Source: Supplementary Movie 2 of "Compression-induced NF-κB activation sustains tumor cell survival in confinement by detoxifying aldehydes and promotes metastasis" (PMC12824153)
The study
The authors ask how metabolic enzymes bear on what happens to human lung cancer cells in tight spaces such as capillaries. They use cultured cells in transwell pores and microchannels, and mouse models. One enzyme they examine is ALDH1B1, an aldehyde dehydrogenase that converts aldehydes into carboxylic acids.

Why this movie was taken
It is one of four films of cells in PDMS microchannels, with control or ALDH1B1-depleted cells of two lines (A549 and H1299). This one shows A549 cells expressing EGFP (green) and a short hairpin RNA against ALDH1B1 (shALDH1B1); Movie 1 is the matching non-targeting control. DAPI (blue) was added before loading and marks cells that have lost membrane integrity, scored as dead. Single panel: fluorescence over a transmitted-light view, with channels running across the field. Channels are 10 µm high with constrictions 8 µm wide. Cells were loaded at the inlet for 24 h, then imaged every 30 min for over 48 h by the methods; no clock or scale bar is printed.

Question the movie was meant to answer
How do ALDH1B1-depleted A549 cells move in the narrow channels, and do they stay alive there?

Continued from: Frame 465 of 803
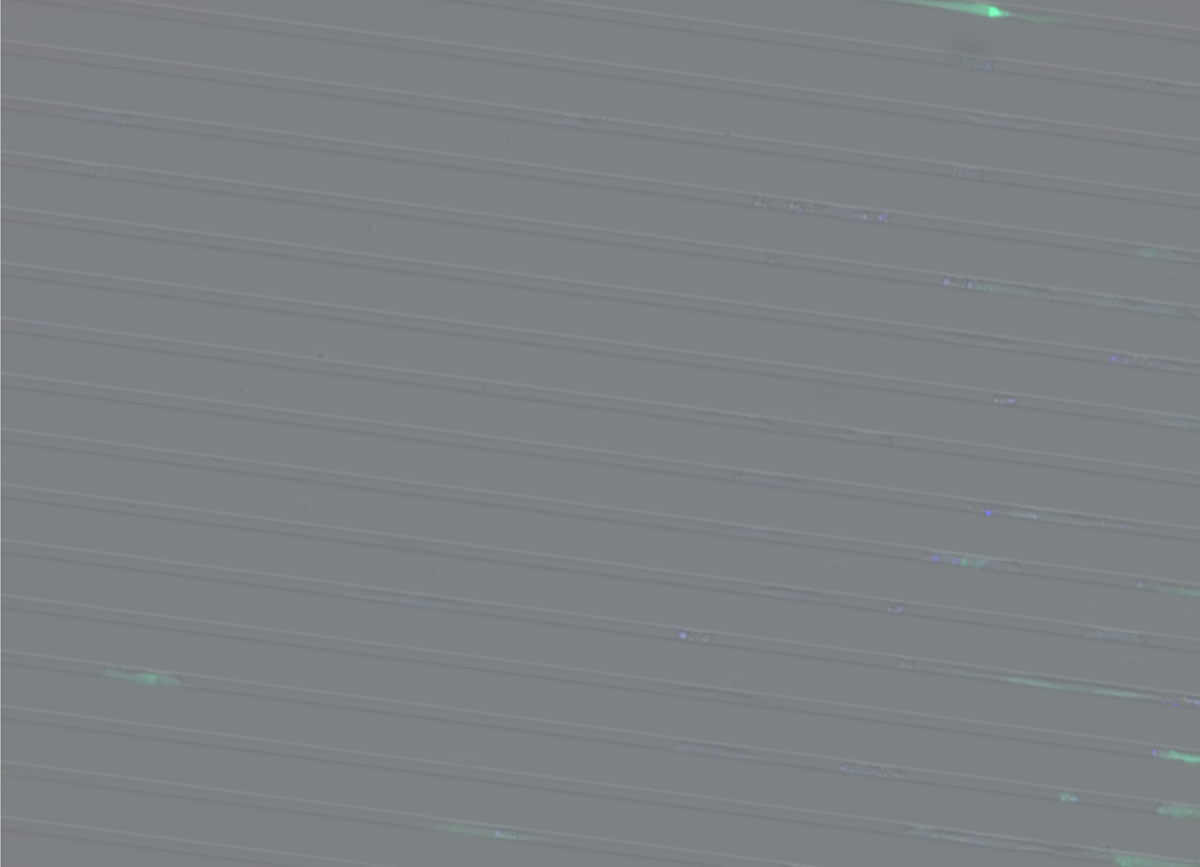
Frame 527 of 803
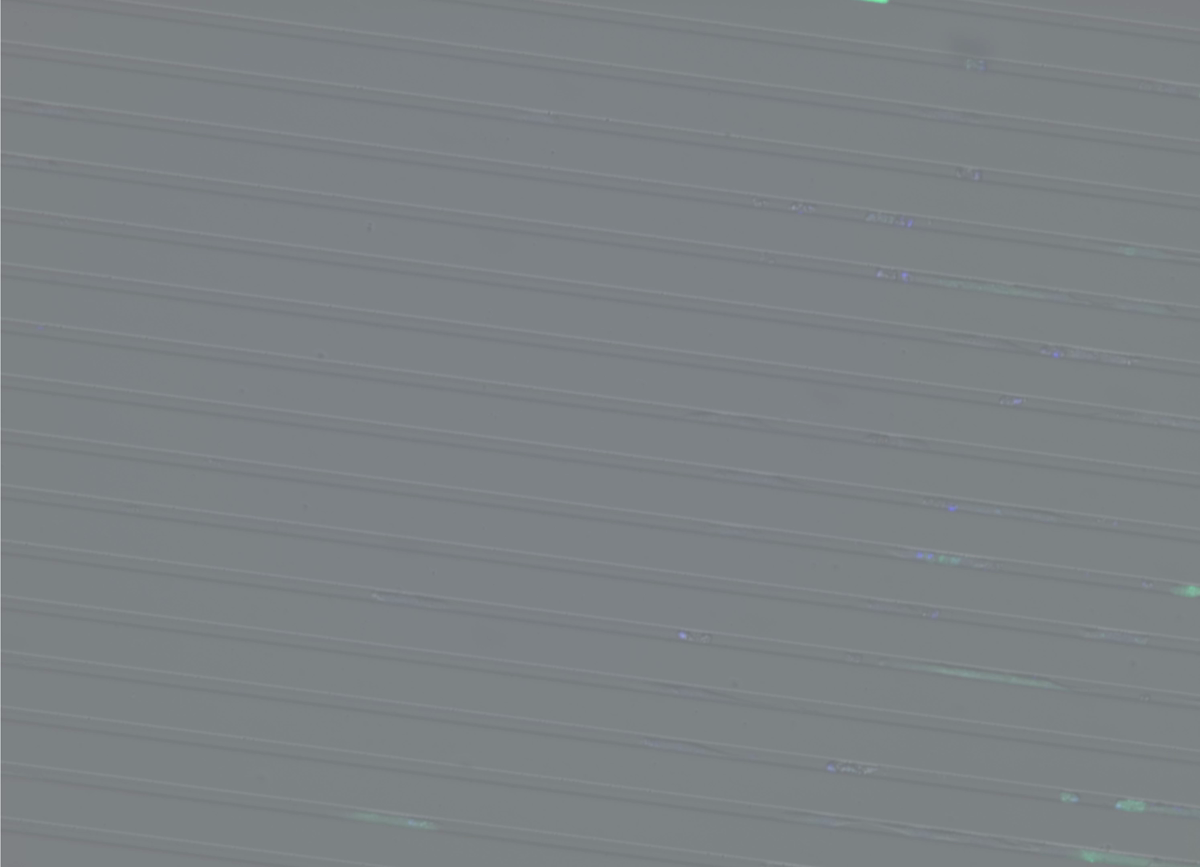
Surviving ALDH1B1-depleted cells still cycle between extending and retracting, while membrane failure continues around them. A long spindle pushes its front deeper early on but pulls in its rear only late, shortening as it moves. This fits actin-driven protrusion followed by myosin contraction. The compact cell freed from the clearest corpse crawls out of view deeper in its channel, still DAPI-negative. The bright cell near the entrance instead backs out of view with its DAPI speck, again supporting attachment. Another spindle extends inward, then contracts into a compact body at the end.

A granular block near the lower channels turns more clearly DAPI-positive midway and then barely moves, so its membrane has probably failed. The patchy cell edges forward, then stalls.

Some remains drift deeper ahead of cells. One speck, still at first, shifts toward the inlet only after an EGFP-poor body seems to reach it from the deeper side, while corpses elsewhere stay put. Local contact therefore explains these shifts better than flow across the array.

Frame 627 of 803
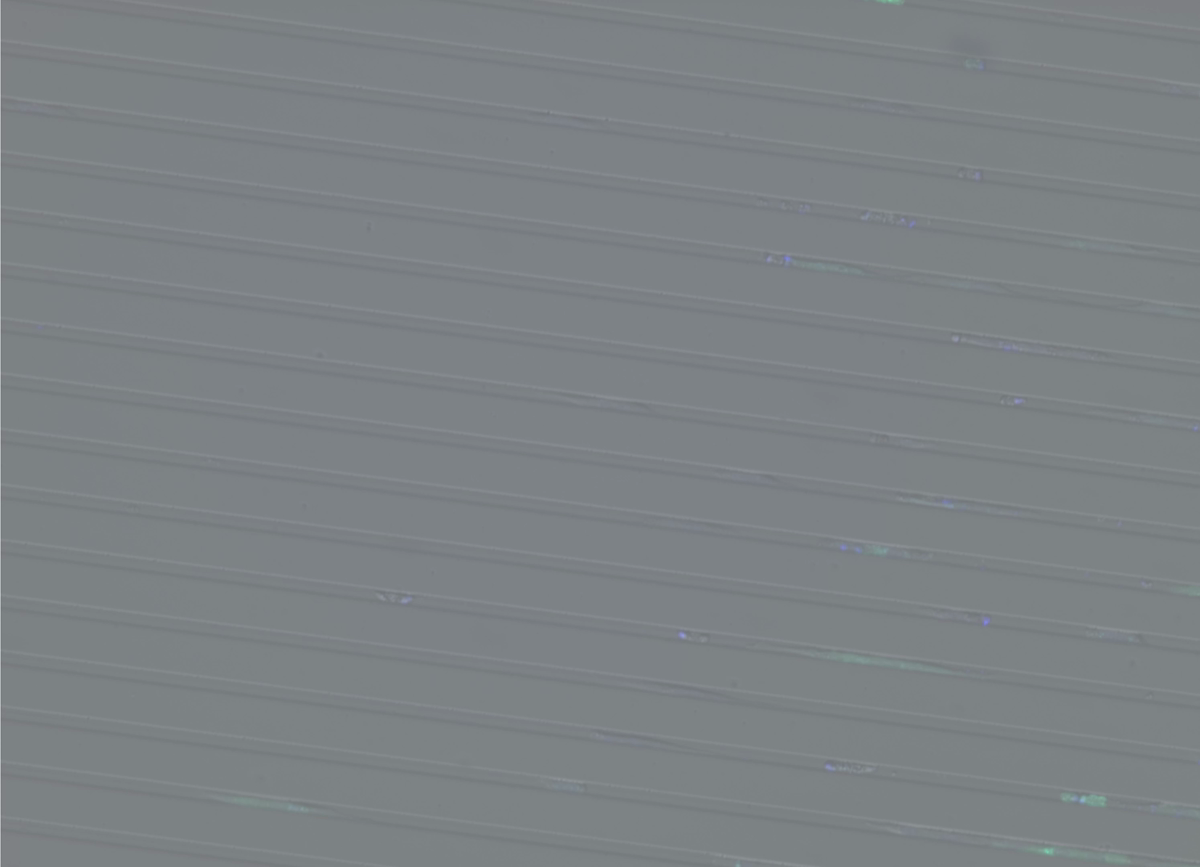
ALDH1B1-depleted survivors are still pushing deeper, and a new death appears far into the array. There, a thin, stretched EGFP-poor cell collapses into a granular block early in the interval; DAPI is faint at once and clearer by mid-interval. This repeats the order seen earlier, with loss of shape before or with the first leak.

The best evidence for contact pushing comes from a spindle behind a DAPI-positive pair of specks. The specks stay put while its EGFP-positive body closes the gap, jump inward mid-interval, pause, then move again with their spacing nearly kept. The patchy granules and DAPI specks also move deeper again together, so a live cell is probably carrying them, whether the patchy cell itself or the translucent neighbour around them.

An EGFP-poor cell in a low channel makes the largest advance, so weak EGFP does not mean death. The long spindle again extends its front first and retracts its rear later. The EGFP-bearing spindle with DAPI granules at its rear leads steadily deeper.

Near the entrance, a bright, compact cell closes on a small EGFP-positive fragment without shifting it much. Both already show faint DAPI while keeping EGFP, so their membranes are probably only slightly leaky. One corpse speck keeps moving toward the inlet with an EGFP-poor cell against its deeper side, while other corpses stay still.

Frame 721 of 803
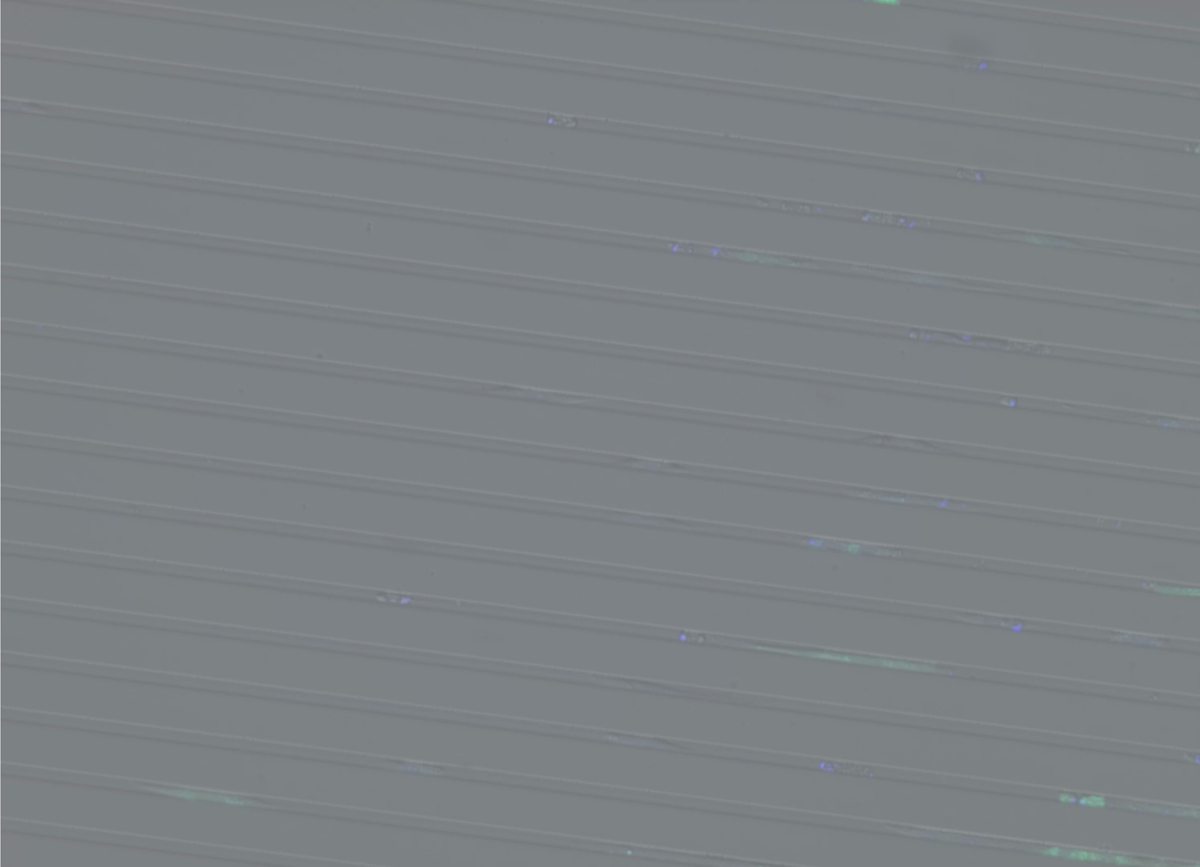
Membrane failure and migration still run side by side among the ALDH1B1-depleted cells. Far into the array, a thin EGFP-poor cell collapses into a granular block early in the interval, and its DAPI strengthens only later, again placing loss of shape before or with membrane rupture. Near the entrance, a granular cell that had kept some EGFP and faint DAPI for hours loses its EGFP within one or two images as DAPI rises sharply. This looks like a late second step, when a slightly leaky cell finally ruptures and its cytosol escapes.

An EGFP-poor cell in a lower channel makes one of the largest advances, fastest mid-interval, so weak EGFP does not mean immobility. The leading EGFP-bearing spindle stalls, then moves deeper. The long spindle instead extends, retracts and re-extends its front with little net progress, which suggests its polarity persists but new protrusions do not hold.

The DAPI specks ahead of the pushing spindle travel deeper but separate from each other, so it is probably shoving loose debris. The speck that moved toward the inlet goes a little further early, then stops with the EGFP-poor cell still against it, so it moves only while that cell does. This favours pushing by contact over flow.

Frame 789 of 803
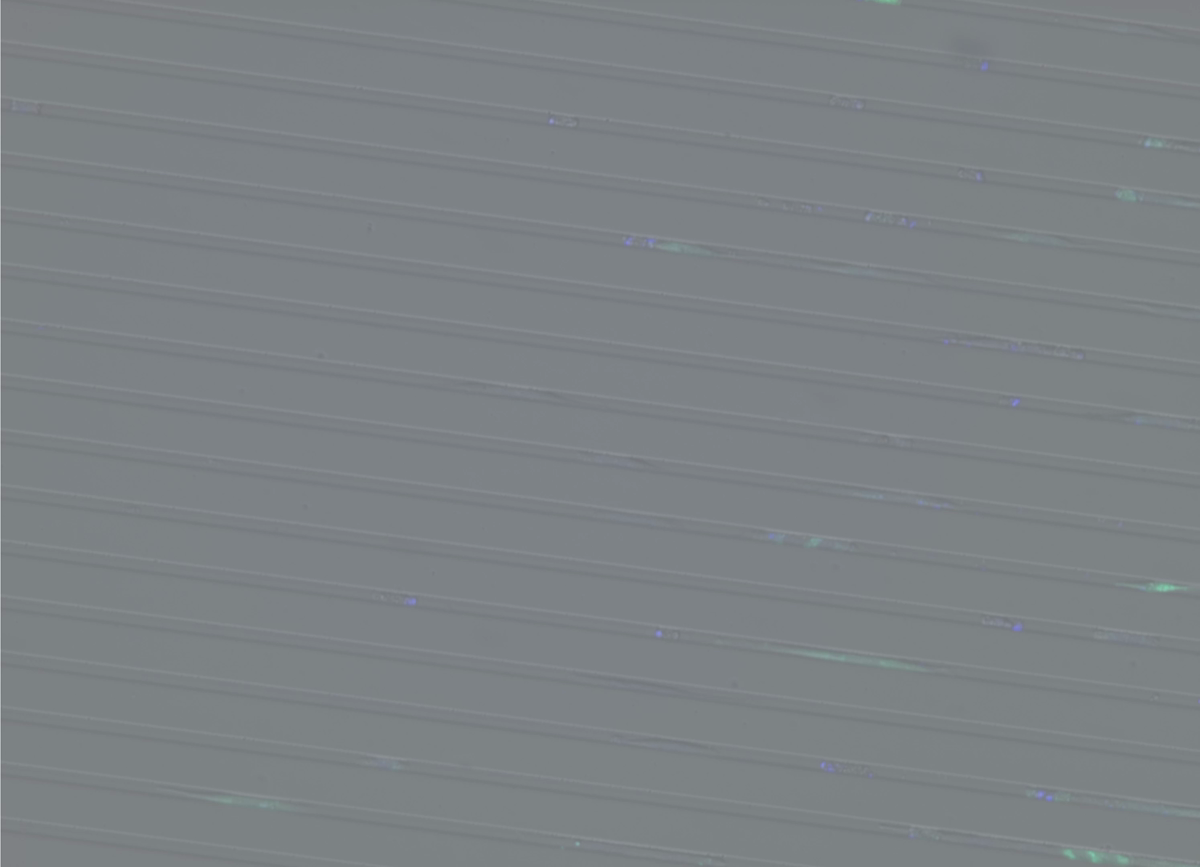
Membrane rupture is still claiming ALDH1B1-depleted cells late in the film. The clearest is near the entrance, where a bright, compact EGFP cell and the small EGFP fragment beside it both lose most of their EGFP within one image, while DAPI roughly doubles in each. Both had kept EGFP with faint DAPI for hours, so this is probably the final rupture of cells that were already leaking, not the start of their death. Why both fail together is not visible. At least four thin, EGFP-poor cells have also shortened into granular blocks, one at the deep edge; most show DAPI, while it is only just appearing in the deepest. This repeats the link between collapse and leakage.

Survivors still differ in direction. The patchy material moves deeper with its DAPI specks, and the pushing spindle advances behind debris whose pieces now close up, as expected of material being compacted. The leading EGFP-bearing spindle reverses toward the inlet, mostly late, so its polarity has switched. More EGFP-bearing cells come in from the entrance, so invasion continues. One long, granular EGFP-poor body with DAPI specks along it, which earlier moved deeper, slides toward the inlet midway with no pusher I can identify. It may be a live cell that reversed while carrying debris, since a corpse would need a push.

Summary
ALDH1B1-depleted A549 cells crawled into narrow channels by extending a front and later contracting the rear; some divided there and others died throughout the film. No clock is printed. The 803 frames hold 64 separate images, each shown for 12–13 frames; at one image per 30 min the film spans about 31.5 h, less than the 48 h in the methods, so hours are approximate. At frame 1 most channels were empty and DAPI was faint and sparse. By frame 89 (3.5 h) one granular cell had become DAPI-positive remains and the dim leading cell had divided. From frames 139 to 277 (5.5–11 h) some cells advanced, others reversed, one caught up with that corpse and an EGFP-poor cell divided. By frame 377 (15 h) the first had broken free, while stretched cells had collapsed into granular, DAPI-positive blocks. The leader then left view, and the freed cell followed by frame 527 (21 h). Similar collapses recurred deeper by frames 627 and 721 (25–28.5 h). By frame 789 (31.5 h), DAPI-positive remains occupied many channels, yet spindles still migrated and new cells entered.

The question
The movie partly answers the question. Depleted cells can move in the channels: the front daughter of the leader reached the far edge by about frame 465, and the cell freed from the corpse crossed much of the view between frames 327 and 514, about 7.5 h. Movement is intermittent, with pauses and reversals (frames 139, 201, 789). Survival is uneven: DAPI-positive remains build up almost continuously, while other cells keep moving and a few divide. Death is therefore frequent but not universal. The matching control, Movie 1, also accumulates DAPI, to a similar total area, but its EGFP-positive area in the channels grows roughly sixfold while here it ends slightly lower, partly because bright cells leave the view. That fits poorer survival or weaker invasion after depletion, but it is one field each, with many EGFP-poor cells here. Showing that ALDH1B1 loss causes death or alters speed still needs cell counts, replicates and a rescue.

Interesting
First, death seems to have two steps. Stretched cells collapse into granular blocks, and faint DAPI follows at once or within about two hours (frames 264–352, 440–514, 540–677). Some then keep EGFP with faint DAPI for many hours before EGFP drops and DAPI jumps within an image or two (near frames 702 and 740). This could be a death programme with a slow leak and later rupture. Such secondary rupture is known after apoptosis, and which dye enters depends on the route (PMC8289853). I am fairly sure of the order, not the mechanism. Caspase and lipid-peroxidation reporters, with matching inhibitors, would test it; ferroptosis is plausible because ALDH1B1 limits the lipid aldehyde 4HNE (PMC9588786).

Second, cells divide in the channels: two clear cases (frames 77–90 and 240–264) and about three probable ones, and some probable daughters later collapse. In other cell types confinement lowers but does not abolish division (PMC10427377). A chromatin marker would show whether death follows division unusually often.

Third, survivors move corpses by contact: specks wait, then move as a cell arrives, deeper ahead of one spindle (frames 527–789) and toward the inlet ahead of a reversing cell (frames 514–652). Movement in both directions argues against flow. The patchy group, and a daughter of the leader, also travel for hours with DAPI-positive specks. They may carry debris, or survive local damage; for the patchy group the carrier may be an EGFP-poor neighbour. Confocal imaging with a membrane and nuclear marker would decide, and shows why DAPI overlap alone may overcount death.

